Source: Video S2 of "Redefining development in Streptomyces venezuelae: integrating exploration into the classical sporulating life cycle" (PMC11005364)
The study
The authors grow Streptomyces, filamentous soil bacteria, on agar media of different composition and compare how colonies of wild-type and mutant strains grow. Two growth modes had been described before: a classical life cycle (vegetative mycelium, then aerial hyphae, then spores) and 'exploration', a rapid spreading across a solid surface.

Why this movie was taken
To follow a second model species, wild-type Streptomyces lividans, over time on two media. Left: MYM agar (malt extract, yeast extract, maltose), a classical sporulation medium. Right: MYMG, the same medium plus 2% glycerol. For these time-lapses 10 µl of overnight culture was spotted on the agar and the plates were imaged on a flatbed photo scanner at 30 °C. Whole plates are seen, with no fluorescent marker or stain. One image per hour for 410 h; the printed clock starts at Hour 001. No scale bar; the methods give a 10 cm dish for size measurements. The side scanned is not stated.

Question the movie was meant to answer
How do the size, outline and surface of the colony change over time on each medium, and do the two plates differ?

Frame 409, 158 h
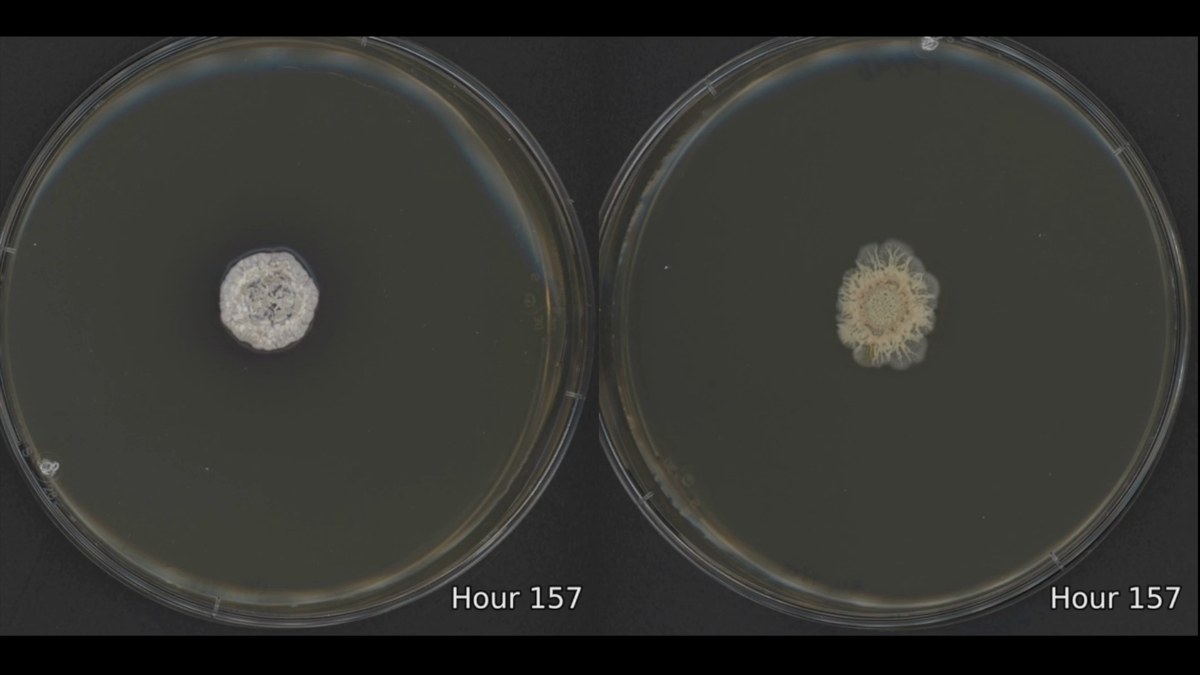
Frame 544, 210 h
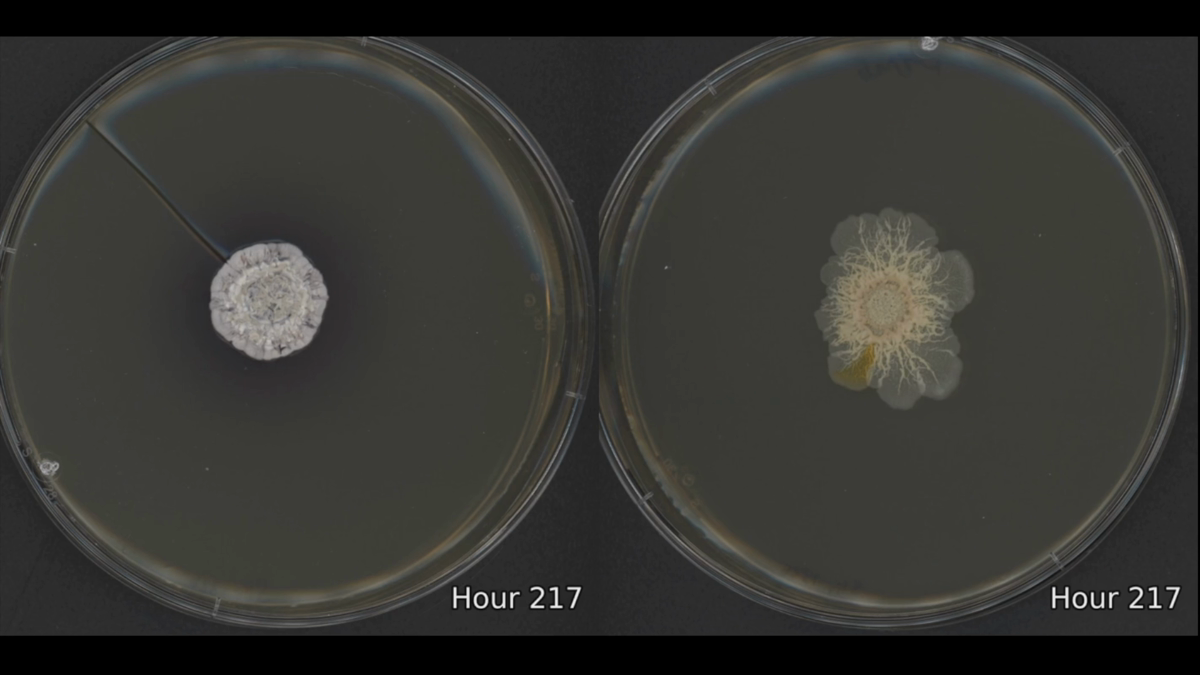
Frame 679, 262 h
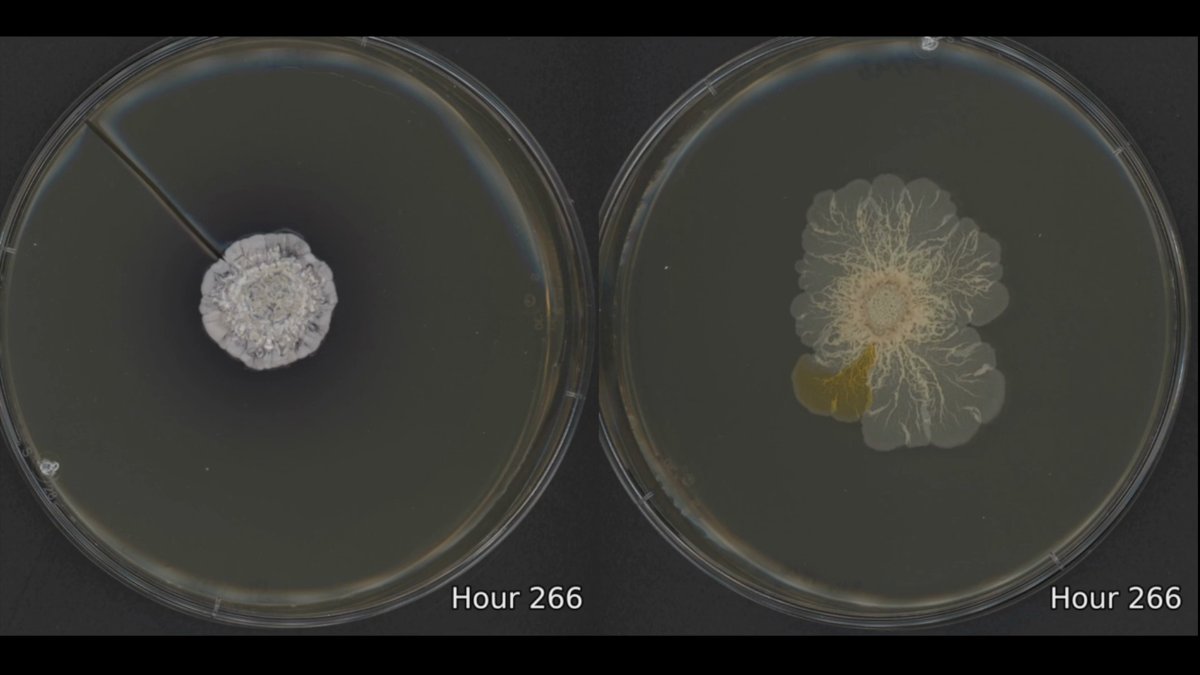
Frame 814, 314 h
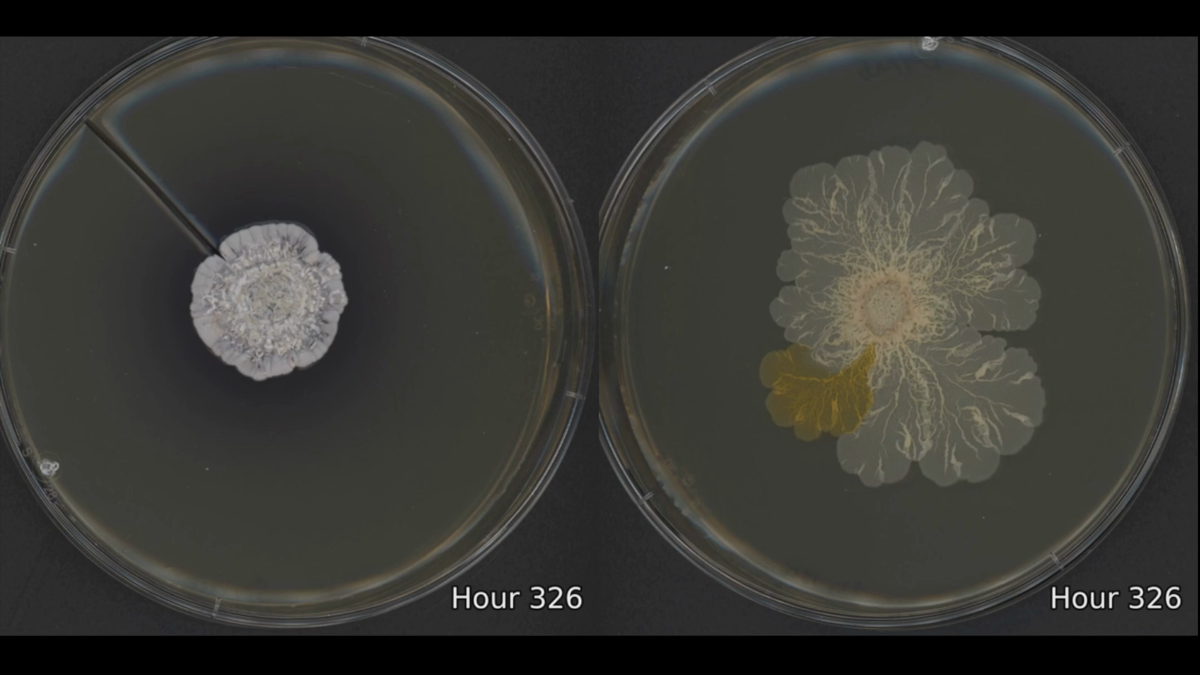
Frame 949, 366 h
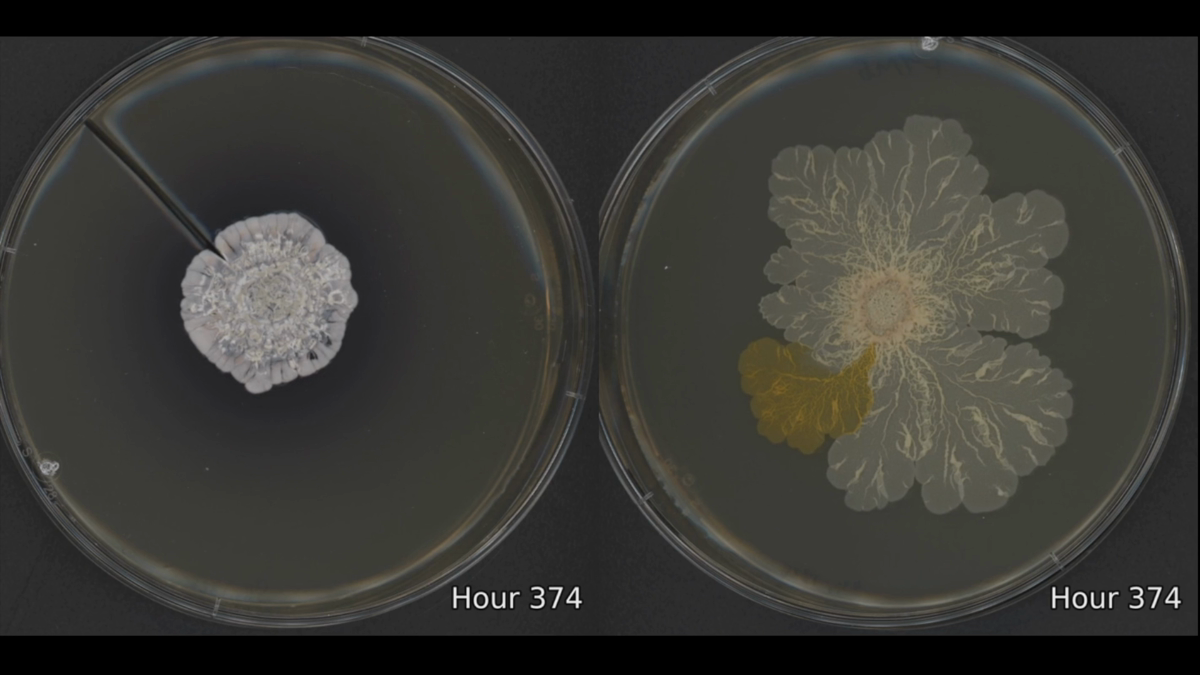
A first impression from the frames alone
A single amber sector arises and keeps its colour, sharp edges and front position for over 250 h. Seen: a small amber patch near the front by about printed Hour 145 becomes a uniformly pigmented wedge. It widens outward, subdivides into lobes, later gains its own ridges, and shows little visible leakage into unpigmented neighbours. It advances near the colony average. Established: sectors with straight radial edges in expanding colonies usually mark clonal lineages, and Streptomyces chromosomes are unstable. Inference: a heritable pigment or regulatory variant that arose at the front and carries little spreading cost. The pigment is probably cell-bound or poorly diffusible. An epigenetic or locally induced pigment switch, or a contaminant, remains possible.

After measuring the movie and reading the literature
One amber sector persists in a spreading Streptomyces colony
In one filmed colony of Streptomyces lividans, a single amber patch appears at the edge on about day six and grows into a lasting wedge that spreads at a pace within the range of the rest of the colony, which looks like the lineage of one altered cell or hypha, although no one re-grew it to check.

This is one sector on one plate, and nobody re-grew, sequenced or chemically tested it. Heritability, cause and pigment identity are therefore inference.

What is seen: on glycerol-supplemented MYM, Streptomyces lividans spreads as a thin, lobed, ridged sheet. At about 136 h one point of its lower-left margin turns yellower than the rest of the front, as a streak inside a lobe whose other half is still pale. Over 270 h it becomes an amber wedge with lobes and ridges like those of the pale colony. No second amber patch appears in 144 sampled frames, and 0 of 11,132 amber pixels revert. None appears on the MYM plate (at most 2 px of noise) or on the S. venezuelae plate, though these differ in medium or species.

The wedge behaves like a lineage. New ground is colonised pale and then pigments after a delay that is constant after 200 h; its length, 6-22 h, depends on the threshold. Across the right edge, pale mycelium never changes, and that edge moved 2 px in 140 h.

Three measurements go against the first reader's wording. The upper-left flank is not sharp: it is a gradient 20-25 px wide that crept 8 px. Pigment is not wholly retained: agar just outside the amber front grows yellower than agar outside pale fronts, about 3 grey levels against 0.8 at 405 h, though this is far weaker than the dark MYM halo. And the wedge stays behind the mean radius; its speed, 0.435 px/h, is 88% of the mean of equally wide pale blocks (0.492, range 0.345-0.588). A large handicap is unlikely, but a moderate cost is possible. Front share rose from 4% to 14% between 194 and 286 h, then stayed near 15%.

The best reading is a clonal variant of the parent. A very stable switch looks the same, and a contaminant is unlikely but untested.

The source paper describes expansion and wrinkling but, in the passages read, no coloured sector. Fig. 6A shows, unremarked, a pale-pink sector on an S. lividans MYMG plate; whether it is the same phenomenon is unknown. Fig. S4 could not be opened. The nearest known work is on S. coelicolor overproducers, which carry large deletions and compete poorly, with mutants enriched in the interior. What is left as new is one filmed amber sector carried on an exploring front. Ten searches found no such report, which is weak evidence of absence.

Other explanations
1. Epigenetic or bistable pigment switch, very stable: predicts the same picture; FOR: nothing specific; AGAINST: no reversion (0 of 11,132 px) and no second origin; about 0.14. 
2. Contaminant or mixed inoculum: FOR: distinct colour, one origin, species unchecked; AGAINST: arises inside an existing lobe with the same rim, lobes, ridges and similar speed; about 0.1. 
3. Local induction by agar, light or a signal: AGAINST: the pigmenting zone travels about 100 px with the front and stops at a static edge; about 0.04. 
4. The wedge is mainly diffusing pigment: yellow coelimycin is excreted to the medium; FOR: weak halo and creeping flank; AGAINST: static right edge and amber ridges; about 0.02 as the cause of the wedge. Chemical identity stays open. 
5. Imaging artefact: same lamp and plate, neighbours unchanged; below 0.01.

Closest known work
Nearest: PMC9046218 (passages opened): S. coelicolor colonies give rise to large-deletion, antibiotic-overproducing mutants that lose badly in competition. Same: lasting metabolite variants arise within a colony. Differs: other species, no exploration, no filmed sector, large fitness cost. 
PMC11923614 (passages opened): S. coelicolor mutants, scored by colour and shape, are more frequent in the interior than at the edge. Differs: here one variant is carried on the front. 
PMC6667686 (passages opened): yellow coelimycin, excreted. Differs: the pigment here is mostly retained. 
PMC8262882 (passages opened): regulated, radial pigment patterns in S. coelicolor, not a sector. 
PMC5207766 (passages opened): founding exploration paper; no coloured sector in the passages found. 
PMC13538131 (passages opened): review of exploration and deletion-based division of labour as separate topics. 
LEFT AS NEW: one time-lapse of an amber sector carried on an exploring front.

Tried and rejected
My own first statement of almost no agar halo: a finer test finds a weak, growing one. A fixed 12 h pigment delay: its length depends on the threshold, 6-22 h; only its constancy holds. Diffusion as the cause of the wedge (static right edge). Takeover by a faster variant (front share levels at 0.14-0.15). A clearly slower variant (within range, but below the block mean). Second origin or reversion (none; the only other patch is the old core). Recurrence in the other movie or on MYM (none). A carotenoid pigment: search only, nothing that tests it.

